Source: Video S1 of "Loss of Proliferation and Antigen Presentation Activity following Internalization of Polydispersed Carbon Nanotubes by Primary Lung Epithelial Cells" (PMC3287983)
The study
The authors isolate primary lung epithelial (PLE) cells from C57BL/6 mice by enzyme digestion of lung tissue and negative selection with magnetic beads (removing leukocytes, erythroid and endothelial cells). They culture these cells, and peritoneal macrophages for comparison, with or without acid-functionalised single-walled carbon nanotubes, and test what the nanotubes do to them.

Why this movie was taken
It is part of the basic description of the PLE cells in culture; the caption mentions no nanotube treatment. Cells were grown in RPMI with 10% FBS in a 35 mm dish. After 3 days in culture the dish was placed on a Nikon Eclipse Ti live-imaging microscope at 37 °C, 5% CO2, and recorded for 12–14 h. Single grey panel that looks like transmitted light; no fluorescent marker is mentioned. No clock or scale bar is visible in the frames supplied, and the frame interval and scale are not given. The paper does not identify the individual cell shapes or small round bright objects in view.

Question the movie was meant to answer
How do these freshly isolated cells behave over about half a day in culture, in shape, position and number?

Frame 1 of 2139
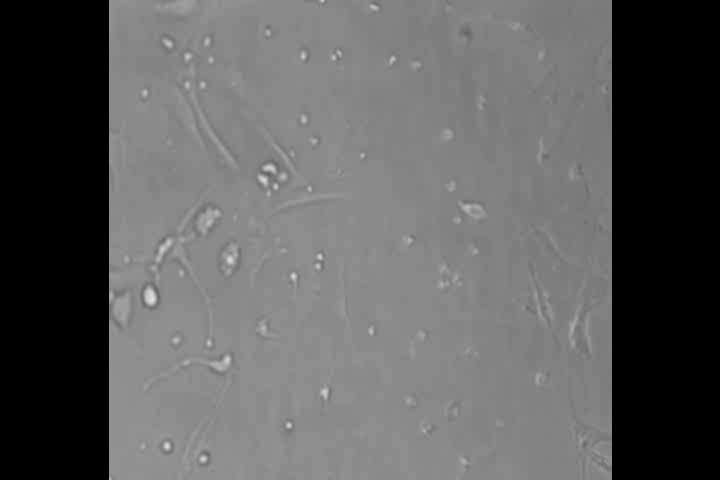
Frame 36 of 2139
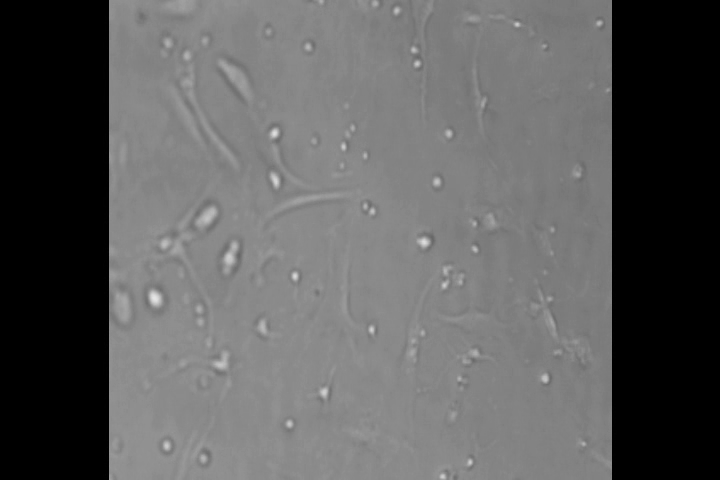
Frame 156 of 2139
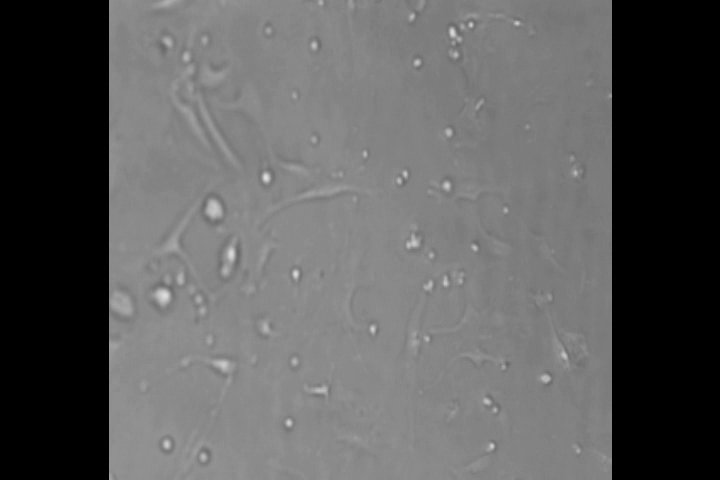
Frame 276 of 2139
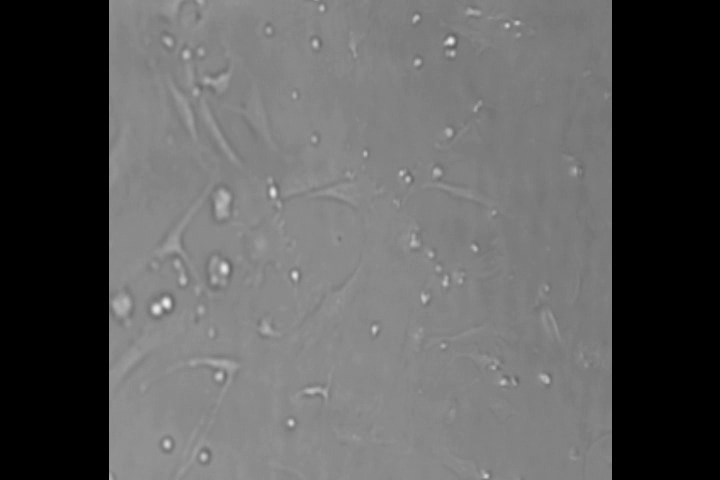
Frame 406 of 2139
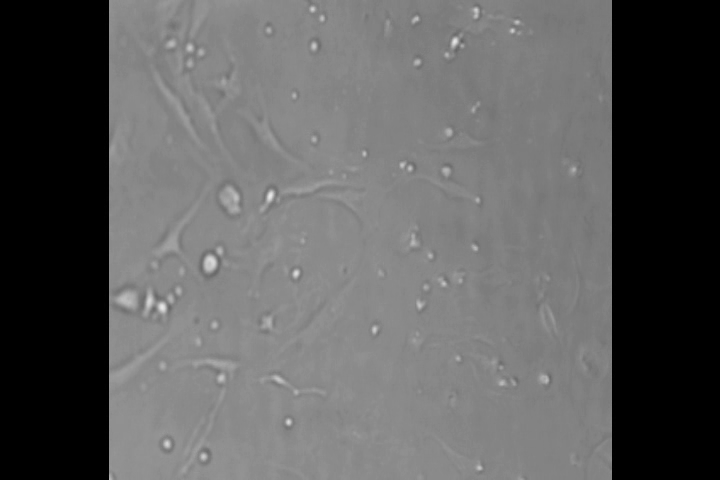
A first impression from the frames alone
The compact population grows from four to nine cells with no visible loss. Seen in the sampled frames: four large compact cells at the start (two granular ovals, one smooth cell, one broad left-edge cell), seven by 716 and still seven at 1336, eight at 1431, nine at 1641, nine at 1921 and nine at 2136. Three founder divisions plus two second-generation divisions account for every added cell (4+3+2=9). The broad left-edge cell never divides. The summary left net growth uncounted, but this subgroup can be counted. Established: primary type II cells on plastic in serum generally divide little and flatten. Inference: a growing lineage that stays compact and ruffled with no visible death may be residual self-renewing macrophages or a progenitor-like epithelial cell; the movie cannot say which.

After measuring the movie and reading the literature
Four compact lung cells become nine by division
In a dish of cells freshly taken from mouse lung, one loose group of four compact cells became nine through five divisions (four seen clearly, one probable), with none seen dying or arriving, and their daughters stayed compact while the daughters of five flat neighbours flattened again at once; what kind of cell they are is untested.

What could not be tested comes first. No second movie exists, and no marker image of this culture, so neither repetition nor cell identity can be checked. My only automatic count failed on touching cells and did not show the rise; the count rests on seeded tracking checked by eye.

Within those limits the first reader is right. Four compact cells lie at the left at frame 1: two granular ovals (A, B), a smooth cell (C) and a broad edge cell (E). C splits at 261, A at 493, and both daughters of C at 1385-1389 and 1589-1593. B rounds at 641-657 and is two cells by 673, but the furrow is not seen, and a second cell lying on B from the start is possible. So four of five divisions are clear and one is probable. Nine cells remain at the end; none of the nine was lost and none entered. Different families never come closer than 18 px. Growth is unequal: C's family supplies four of nine cells and E never divides.

Division as such is the published point of the movie, supported by cell counts and S-phase fraction. What the paper does not separate is two behaviours in one field. In five flat-cell divisions all ten daughters flatten again within about 10-20 frames; after the five compact divisions the daughters stay compact. The contrast is not absolute, since B2 later stretches into a spindle for about 80 frames and then becomes compact again. A small bright cell beside the group is also compact, so the group's boundary is partly a choice.

Identity is inference. I lean, at about even odds, towards macrophages that escaped the depletion. The same kit left about 1-1.5% myeloid cells in a later study, and lung macrophages multiply among lung stromal cells in plain serum medium. A dividing type II or progenitor cell or another loosely attached cell remains possible. If macrophages, this is a known behaviour in a culture described as epithelial.

One trap: at the stated 12-14 h the two measured cycles (1128 and 1332 frames) would last only 6-9 h. Mitotic rounding in compact and flat cells alike is also too short, about 5-11 min, against about 40-45 min for whole mitosis in other mammalian lines. The file probably spans longer than stated, and I claim nothing about speed.

The deciding test is staining the tracked cells for CD45, F4/80, EpCAM and surfactant protein C.

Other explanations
1) Dividing type II or progenitor epithelial cell: about 30%. For: epithelial-enriched prep; granules could be lamellar bodies; a subset of mouse AT2 cells forms colonies (2.6% in 3-D co-culture). Against: scattering, ruffling, no cohesive island. Untested.
2) Another cell (loosely attached mesenchymal cell, other leukocyte): about 20%. B2's spindle phase allows it.
3) Count raised by edge entry or by rounded flat cells: under 5%; tracking shows neither. A hidden fifth cell on B at the start: about 10%; it would make the growth 5 → 9.
4) A very fast cycle: probably not real. At the stated 12-14 h over 2139 frames (20-24 s each), 1128-1332 frames would be about 6.3-8.7 h. But rounding to cleavage in the same cells takes only about 20-28 frames (7-11 min), and the flat cells are equally short (about 16-28 frames), against about 40-45 min for whole mitosis in seven human and mouse lines. Inference, about 70%: the file spans longer than stated. The two mitosis measures differ, so no corrected duration is claimed, and the acquisition interval could not be recovered.

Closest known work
Nearest: PMC6749721 (opened, passages). Same: resident macrophages of mouse lung (and liver, spleen, brain) multiply with stromal cells in DMEM plus 10% FBS without added CSF. Differs: marker-proven, crude tissue, weeks of culture, no lineage.
PMC8468995 (opened, passages): same method in C57BL/6 and BALB/c lung; fibroblastic cells express Csf1 and Il34; separated macrophages do not propagate substantially.
PMC6312317 (opened, passages): same kit, about 1-1.5% myeloid marker-positive cells left at isolation.
PMC3840660 (opened, passages): a subset of mouse AT2 cells proliferates; supports the epithelial rival.
PMC5077699 (opened, passages): mitosis about 40-45 min, used as a clock.
PMC9688429 (abstract only): alveolar macrophage proliferation in vitro.
LEFT AS NEW: only a four-founder lineage count, with compact and flat shape kept through division, in a culture published as epithelial.

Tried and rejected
Threshold segmentation with a blob count did not reproduce the rise (medians 3-7, up and down), because it misses touching and dim cells; the count therefore rests on seeded tracking checked by eye, not on an independent automatic count. The first seeded tracker had wrong start points and was redone. The first mitosis gallery was off-centre and was redone. Brightness alone fails as a mitosis test: B1 is bright at 1257-1437 without dividing. Cell D's apparent pair at about 1641-1780 was rejected as a division because the satellite is small and is left behind. The earlier draft relied on one flat division and on coarse frames for the rest; all five were then inspected closely. Use of debris near B and C as evidence of phagocytosis was dropped. Frame-difference periodicity did not give the acquisition interval.

